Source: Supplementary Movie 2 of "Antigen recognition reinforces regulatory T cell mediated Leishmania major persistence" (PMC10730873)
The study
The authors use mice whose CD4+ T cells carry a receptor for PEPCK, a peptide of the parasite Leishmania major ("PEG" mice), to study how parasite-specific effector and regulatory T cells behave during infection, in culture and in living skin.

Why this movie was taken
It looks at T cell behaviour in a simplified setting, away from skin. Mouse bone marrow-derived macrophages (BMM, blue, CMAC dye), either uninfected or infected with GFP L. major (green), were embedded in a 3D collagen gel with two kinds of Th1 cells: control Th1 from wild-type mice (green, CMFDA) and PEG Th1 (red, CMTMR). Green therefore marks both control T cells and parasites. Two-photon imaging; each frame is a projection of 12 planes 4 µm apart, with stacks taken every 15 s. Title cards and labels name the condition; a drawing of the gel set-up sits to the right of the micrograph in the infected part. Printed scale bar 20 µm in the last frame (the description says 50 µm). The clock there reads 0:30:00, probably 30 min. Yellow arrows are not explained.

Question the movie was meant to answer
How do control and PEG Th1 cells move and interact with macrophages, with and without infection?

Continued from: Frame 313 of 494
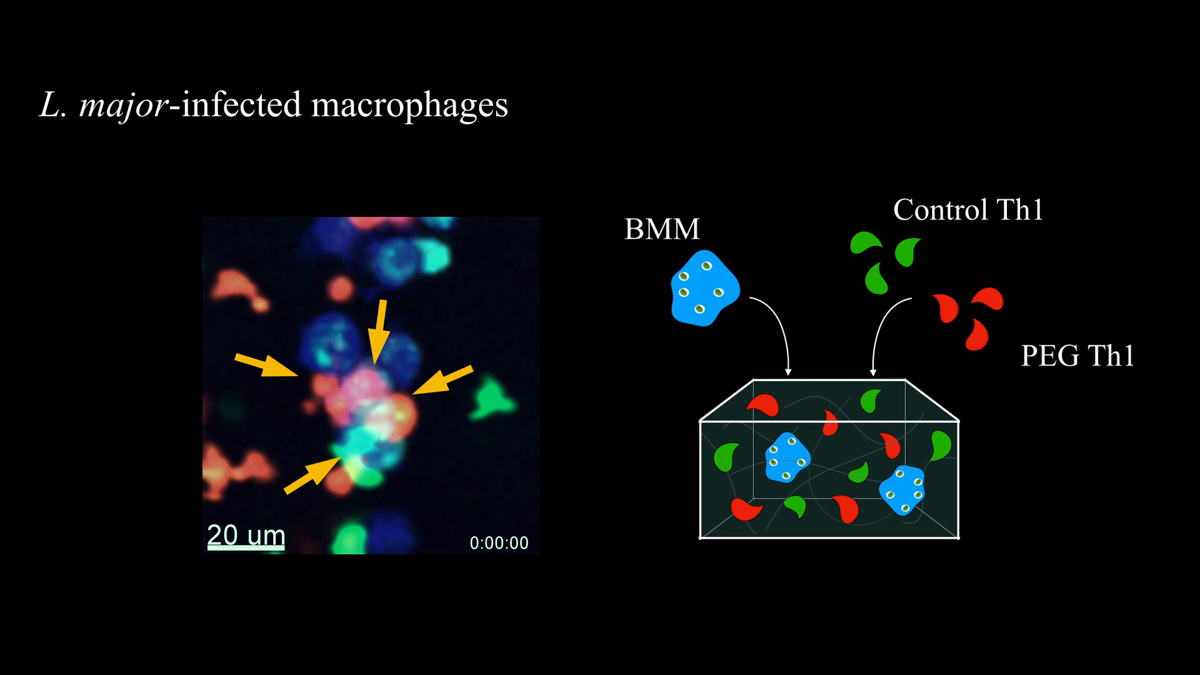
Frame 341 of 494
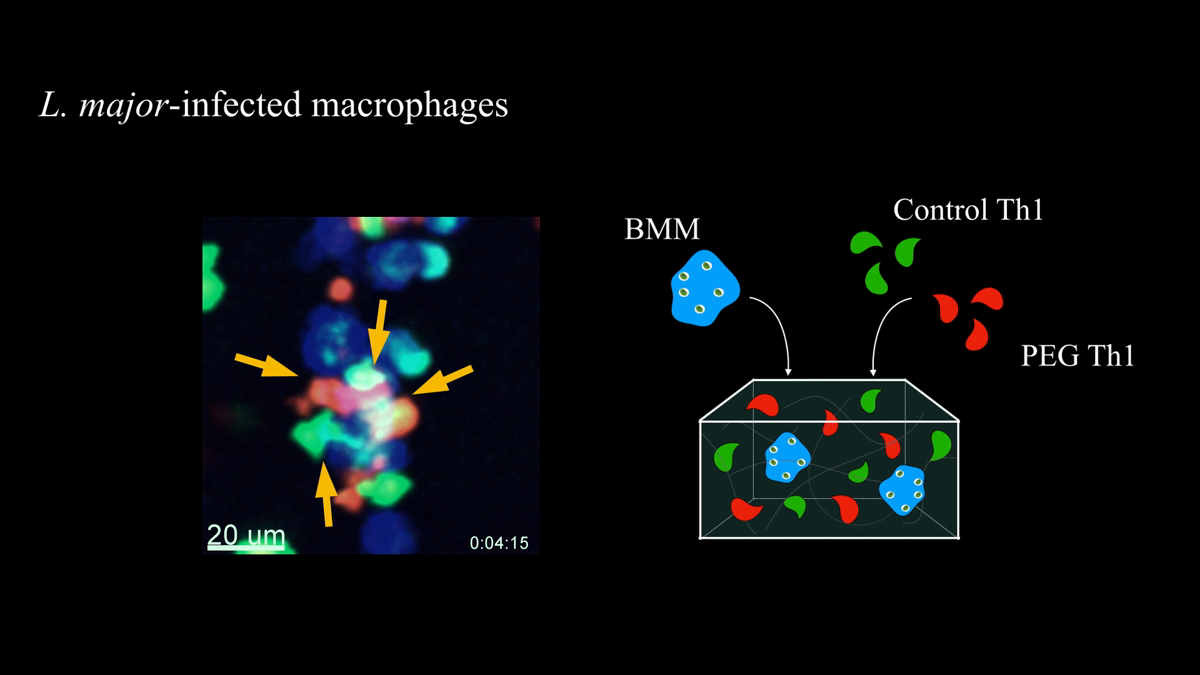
Antigen now seems to be separating the two Th1 populations. The PEG cells between the infected macrophages hold their places for 4:15, changing outline only slightly, as expected if PEPCK recognition has stopped migration and strengthened LFA-1 adhesion. The lower PEG cell is less settled: it stretches, and PEG signal shifts along its macrophage, perhaps still scanning, though a second PEG cell arriving at 0:45 makes identities uncertain.

A control cell touching the same lower macrophage keeps crawling. It rounds the right flank, crosses over or under the macrophage from about 2:00, and by 4:15 emerges on the left with its tail still touching, moving roughly 10 µm/min. Other control cells slide through the cluster, so crowding alone does not immobilize T cells.

The drawn-out PEG cells farther away crawl off, so their motility is intact. However, one isolated round PEG cell also stays put without visible macrophage contact, so stillness is not proof of recognition. PEG contacts have not yet clearly outlasted the antigen-free baseline.

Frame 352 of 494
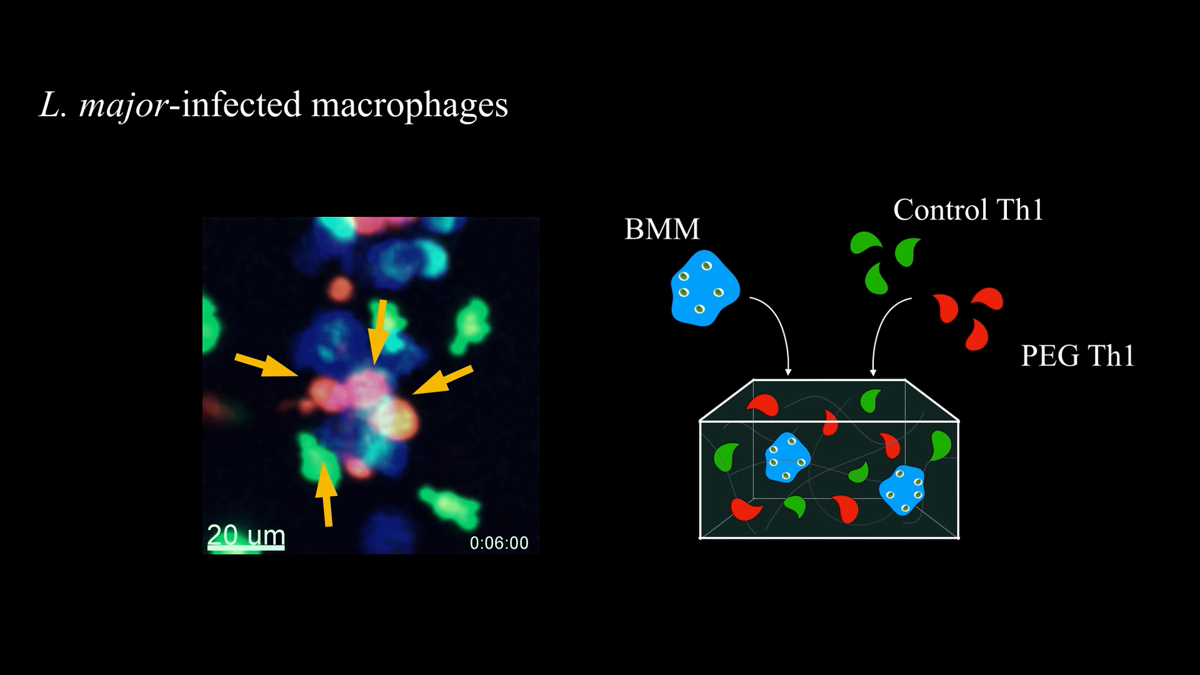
The two Th1 populations diverge further: PEG cells hold and round up on the infected macrophages while control cells disperse. The three PEG cells in the cluster keep their places and become smoother and rounder by 6:00, so their contacts now just exceed the longest crawling visit timed without infection, nearly five minutes. That fits PEPCK recognition holding them, though the margin is not yet decisive.

The lower PEG cell, earlier perhaps still scanning, stretches away from its macrophage at 4:30, then draws back and is compact against its edge by 6:00. Probably a stop signal is collapsing its crawling polarity and reorienting actin toward a synapse, although depth overlap could mimic this.

Control cells touch the same cluster without stopping. One leaves the upper right macrophage and another the cluster's lower edge, each at about 10 µm/min; a third slides off the PEG cells over the neighbouring macrophage. The control cell that crossed the lower macrophage frees its tail by about 5:00 but lingers beside it, so controls also pause.

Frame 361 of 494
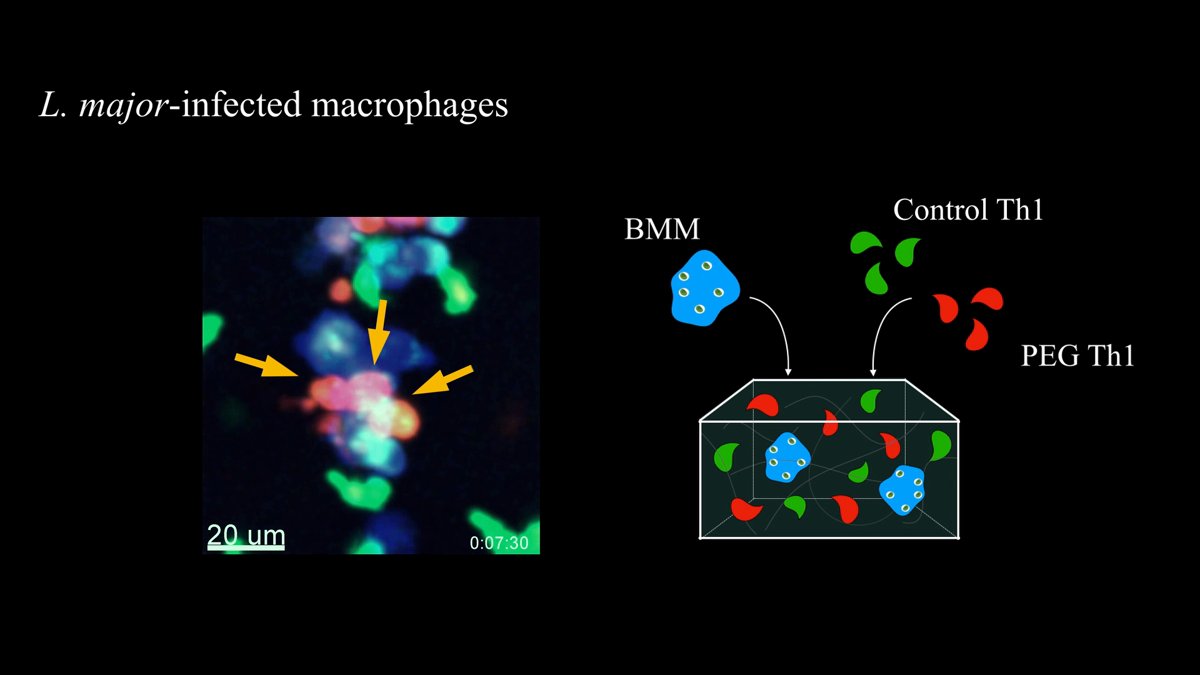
The three PEG Th1 cells in the cluster have held almost the same places for 7:30, against just under five minutes for the longest crawling visit timed without infection, which strengthens the case that PEPCK recognition keeps their migration switched off.

The lower PEG cell corrects my last note: its rounding at 6:00 was not a settled arrest. From 6:30 it flattens into a thin crescent along the infected macrophage's flank, then gathers farther up by 7:30, shifting about 13 µm without visibly detaching. It is probably still scanning, perhaps through a moving contact (a "kinapse"), with adhesion keeping it on the surface; in other work kinapses can last for hours on a stimulatory spot, so moving contacts need not be brief [PMC5775504].

The control cell beside it slides beneath the macrophage at about 10 µm/min, and a narrow gap opens by 7:00. It has been at or beside this macrophage for more than six minutes, so some control visits are longer here too. Its arrow disappears at 6:45, so the arrows probably mark ongoing contacts. Another control leaves the upper right macrophage.

GFP-range signal brightens in several macrophages at 7:30, too abruptly for parasite growth; a depth shift is likelier.

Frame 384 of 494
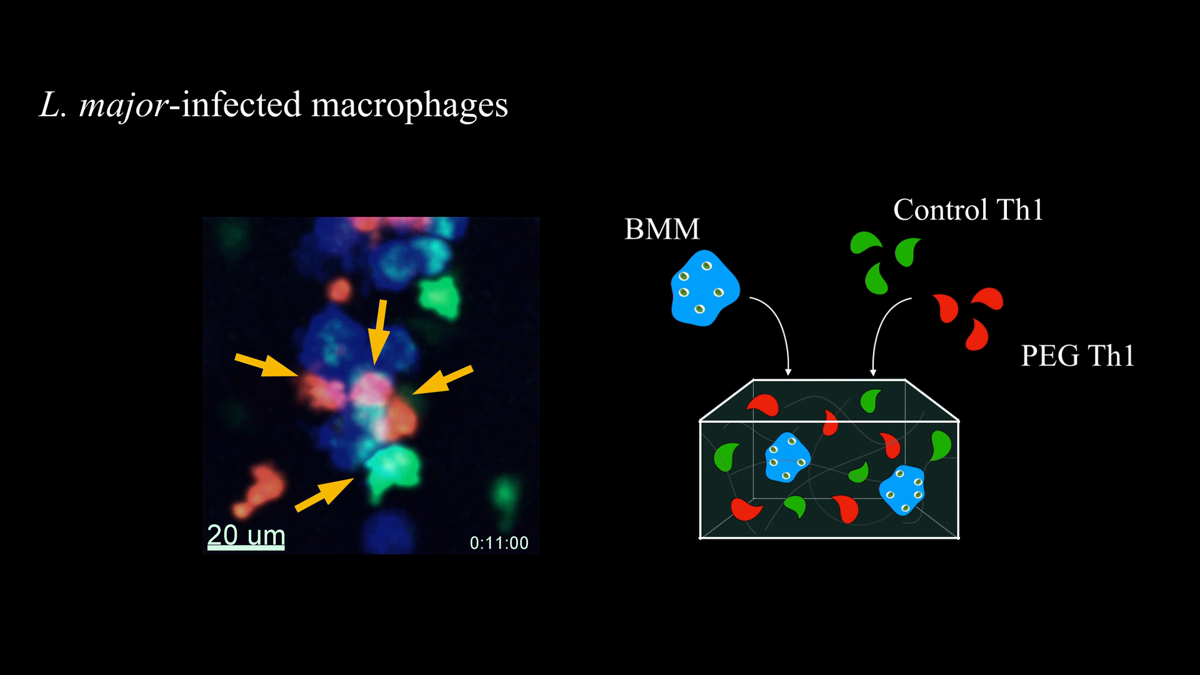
The PEG Th1 cells in the infected cluster have now held for 11 minutes, more than twice the longest crawling visit timed without infection, as expected if PEPCK recognition restrains them. Arrest is not rigid: the right-hand cell turns from round to pointed and the left one keeps extending small protrusions, so actin is probably still working at a stable contact. That activity sets them apart from the inert-looking cells that lingered beside one uninfected macrophage.

The scanning PEG cell seems to leave the lower macrophage's flank. From 8:45 PEG signal appears over the upper one and by 11:00 merges beside the left-hand PEG cell, though overlap makes its identity uncertain. A newly arrived PEG cell with no macrophage to touch crawls at about 5–6 µm/min, so PEG motility remains intact.

Below the cluster, a control cell contacts the lower macrophage from about 9:00. Above the cluster, another slides around a separate infected macrophage and is free by 11:00. Controls therefore visit repeatedly without, so far, staying.

The GFP-range brightening fades by 8:00, supporting a depth shift.

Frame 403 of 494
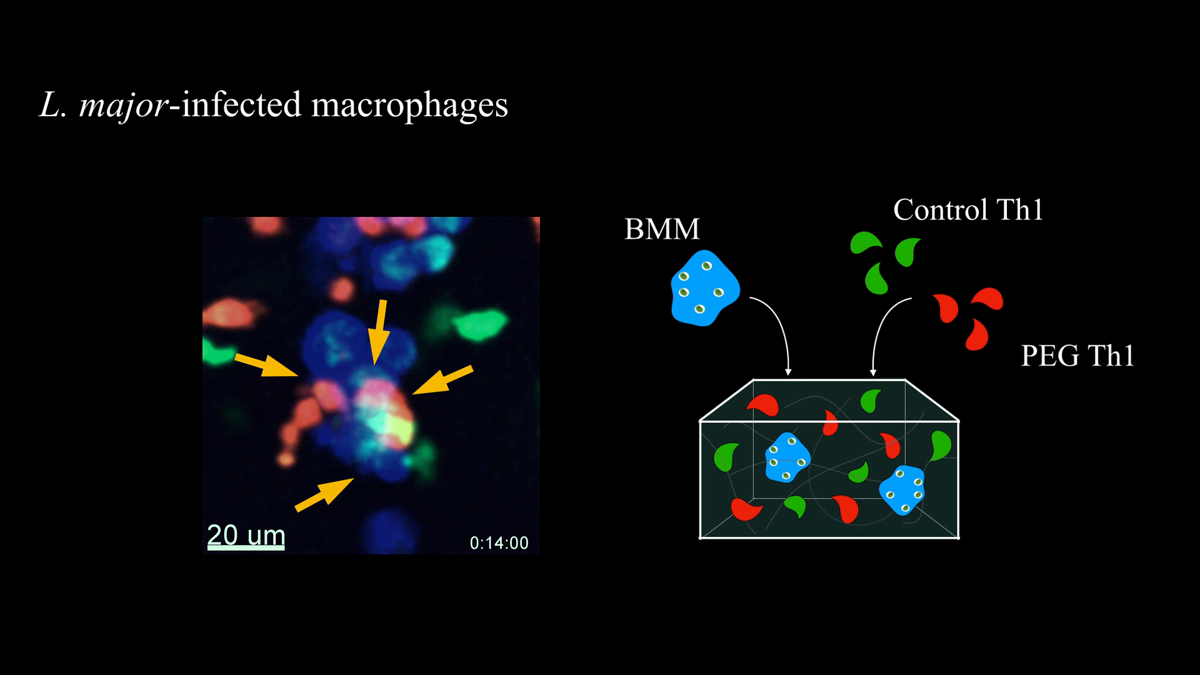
The infected macrophages keep their PEG Th1 cells while control cells circulate around them. Two PEG cells now hold nearly the same positions at 14 minutes. The right-hand one has loosened: by 12:30–13:00 PEG signal reaches over the lower macrophage, then stretches back along its flank by 14:00. It has probably spread and shifted its contact rather than detached, although overlapping cells blur its outline.

A free PEG cell crawls in from below. It tests two fronts at 12:00, keeps the one pointing toward the cluster, and reaches or nearly reaches the left PEG cell by 14:00 at about 6–7 µm/min. Its beaded, drawn-out tail suggests squeezing through collagen pores. Touching another T cell would not be antigen recognition.

The control signal at the lower macrophage separates into what look like two cells. One climbs the right flank and slides across the PEG cell by 13:30–14:00; the other fades beside the macrophage, probably leaving the imaged depth. These controls keep changing position, though they have lingered almost 5 minutes. A control farther up polarizes after 12:30 and crawls away.

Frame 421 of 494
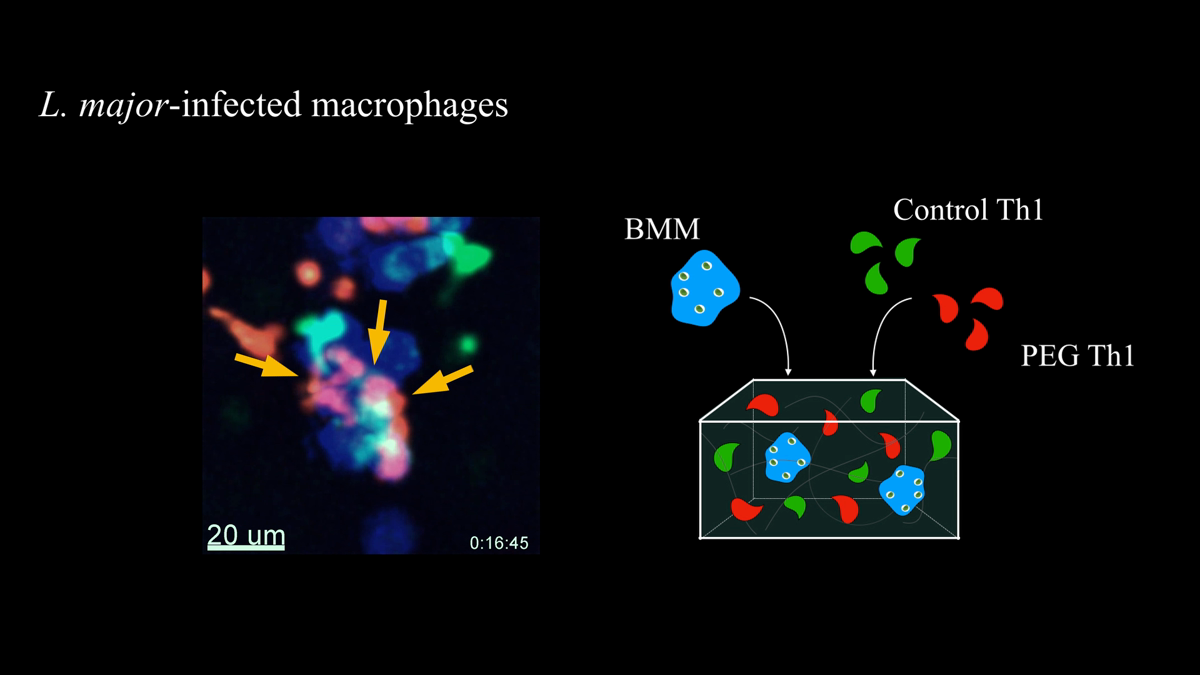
The PEPCK-specific cells now differ in how firmly they are held. The central PEG Th1 cell keeps its place to 16:45, more than three times the longest crawling visit timed without infection, while its neighbours stay attached but migrate over the infected macrophages. The right-hand cell stretches about 10 µm down the lower macrophage's flank. The newcomer from below draws in its tail, and its signal merges with the left PEG cell's into branches over the upper macrophage by 15:45. This suggests adhesion without full arrest, perhaps from weaker or shifting peptide display, though their identities are now blurred.

The climbing control cell squeezes between these PEG cells, narrowing at 15:00–15:15, then reaches the upper macrophage's far edge by 16:45, at about 11 µm/min. If it is the same visitor, it has touched the cluster for more than seven minutes, so duration alone separates the populations less cleanly than sustained position.

Above the cluster, another control cell rises into the imaged depth and touches a separate infected macrophage by 16:15. A free PEG cell rounds up without visible macrophage contact, so rounding alone does not prove recognition.

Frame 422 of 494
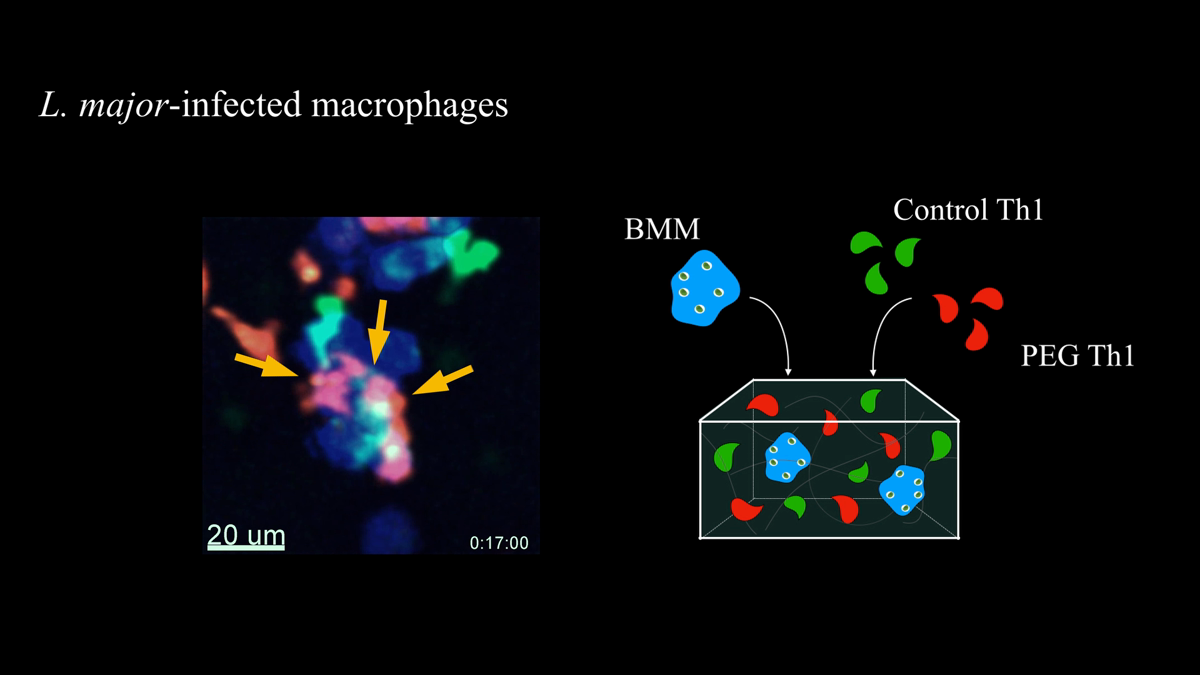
The control Th1 cell that squeezed between the PEG cells is starting to leave the infected macrophages. In 15 s it withdraws its side lobe and pushes its front about 4 µm past the upper macrophage's edge, while its narrow tail stays almost fixed beside the left-hand PEG cells. Front advance before rear release suggests that actin growth has settled on one pseudopod and that myosin II has yet to pull the uropod free; PEPCK recognition is not holding this cell back.

The central PEG cell and its neighbour along the lower macrophage's flank barely move. The left-hand PEG signal gathers its branches into a broader mass, probably retracting trial protrusions while staying attached.

The free PEG cell that had rounded up now extends a short process, so its rounding was probably a pause. The control cell at the separate macrophage above the cluster splits into two lobes, one still touching, so its next direction is undecided.

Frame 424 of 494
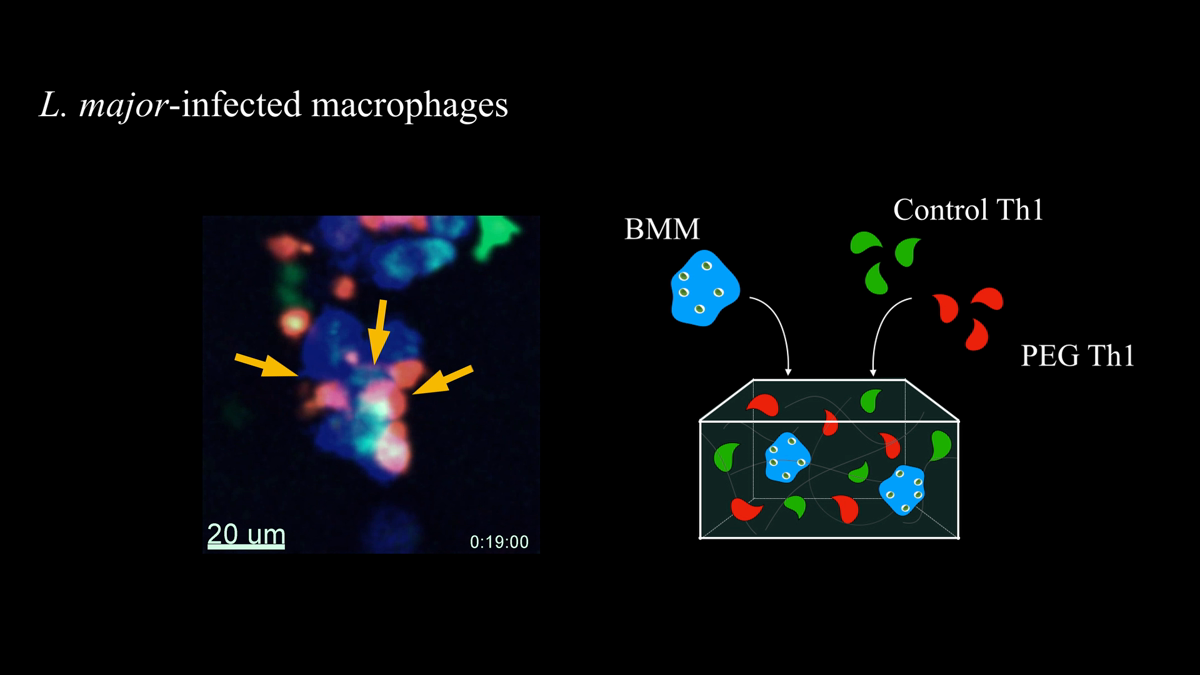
The control Th1 cell has now left the infected macrophages, while two PEG Th1 cells remain. The clock jumps two minutes here, so paths between frames are inferred. The control cell's place on the upper macrophage is empty, and a dim CMFDA signal about 12 µm beyond is probably that cell leaving the imaged depth. The control cell at the separate macrophage above the cluster is clear too, within three minutes of arriving.

The central PEG cell and its neighbour on the lower macrophage's flank barely shift by 19:00, four times the longest crawling visit timed without infection, strengthening the case for PEPCK recognition.

PEG contacts remain uneven, however. The left-hand mass shrinks to one compact cell as PEG signal appears beside the cluster's upper right macrophage; probably one cell crossed the upper macrophage, still scanning. A free PEG cell, likely the one that had extended a process because it carries the same extra signal in the CMFDA range, is rounded at the upper macrophage's edge, too newly arrived to judge as arrested.

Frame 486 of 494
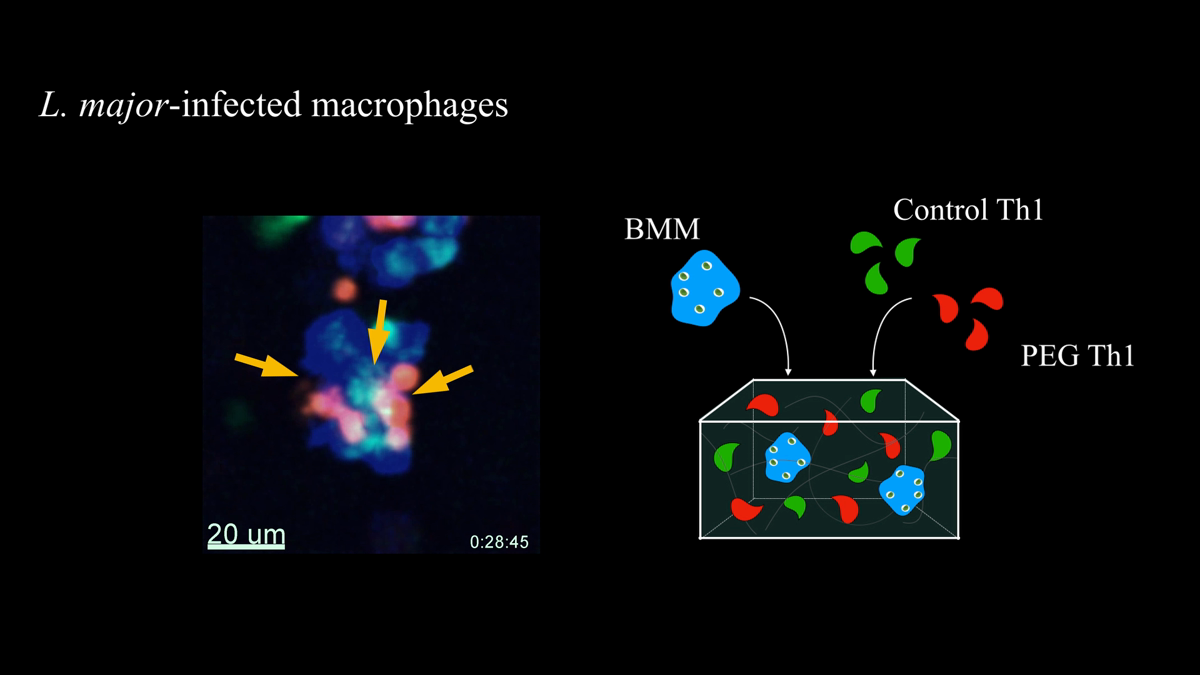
The infected cluster now retains its PEG Th1 cells for most of the half hour, though many move rather than stand still. PEG signal stays at the central right-hand position to 28:45, about six times the longest crawling visit timed without infection, fitting sustained PEPCK recognition. The neighbour that seemed settled on the lower macrophage's flank is not arrested: it probably slides about 9 µm across the macrophage by 20:30, then remains on it while changing shape. PEG signal also moves from the upper right macrophage to the left, stretches back as a thin strand by 25:15 and gathers into a round cell by 27:45. If this is one cell, it is patrolling within the cluster, with adhesion and crawling active together, as in a kinapse.

The lower macrophage is active too: it puts out and withdraws thin membrane processes around 21:00–21:30, 25:30 and 27:00.

Antigen contact is not always enough: the PEG cell at the upper macrophage's edge fades by 20:30 and is gone by 22:15, either crawling off or leaving the imaged depth. Control cells remain transient, while CMFDA/GFP-range signal new on the upper right macrophage from about 27:30 could be a visitor or parasites.

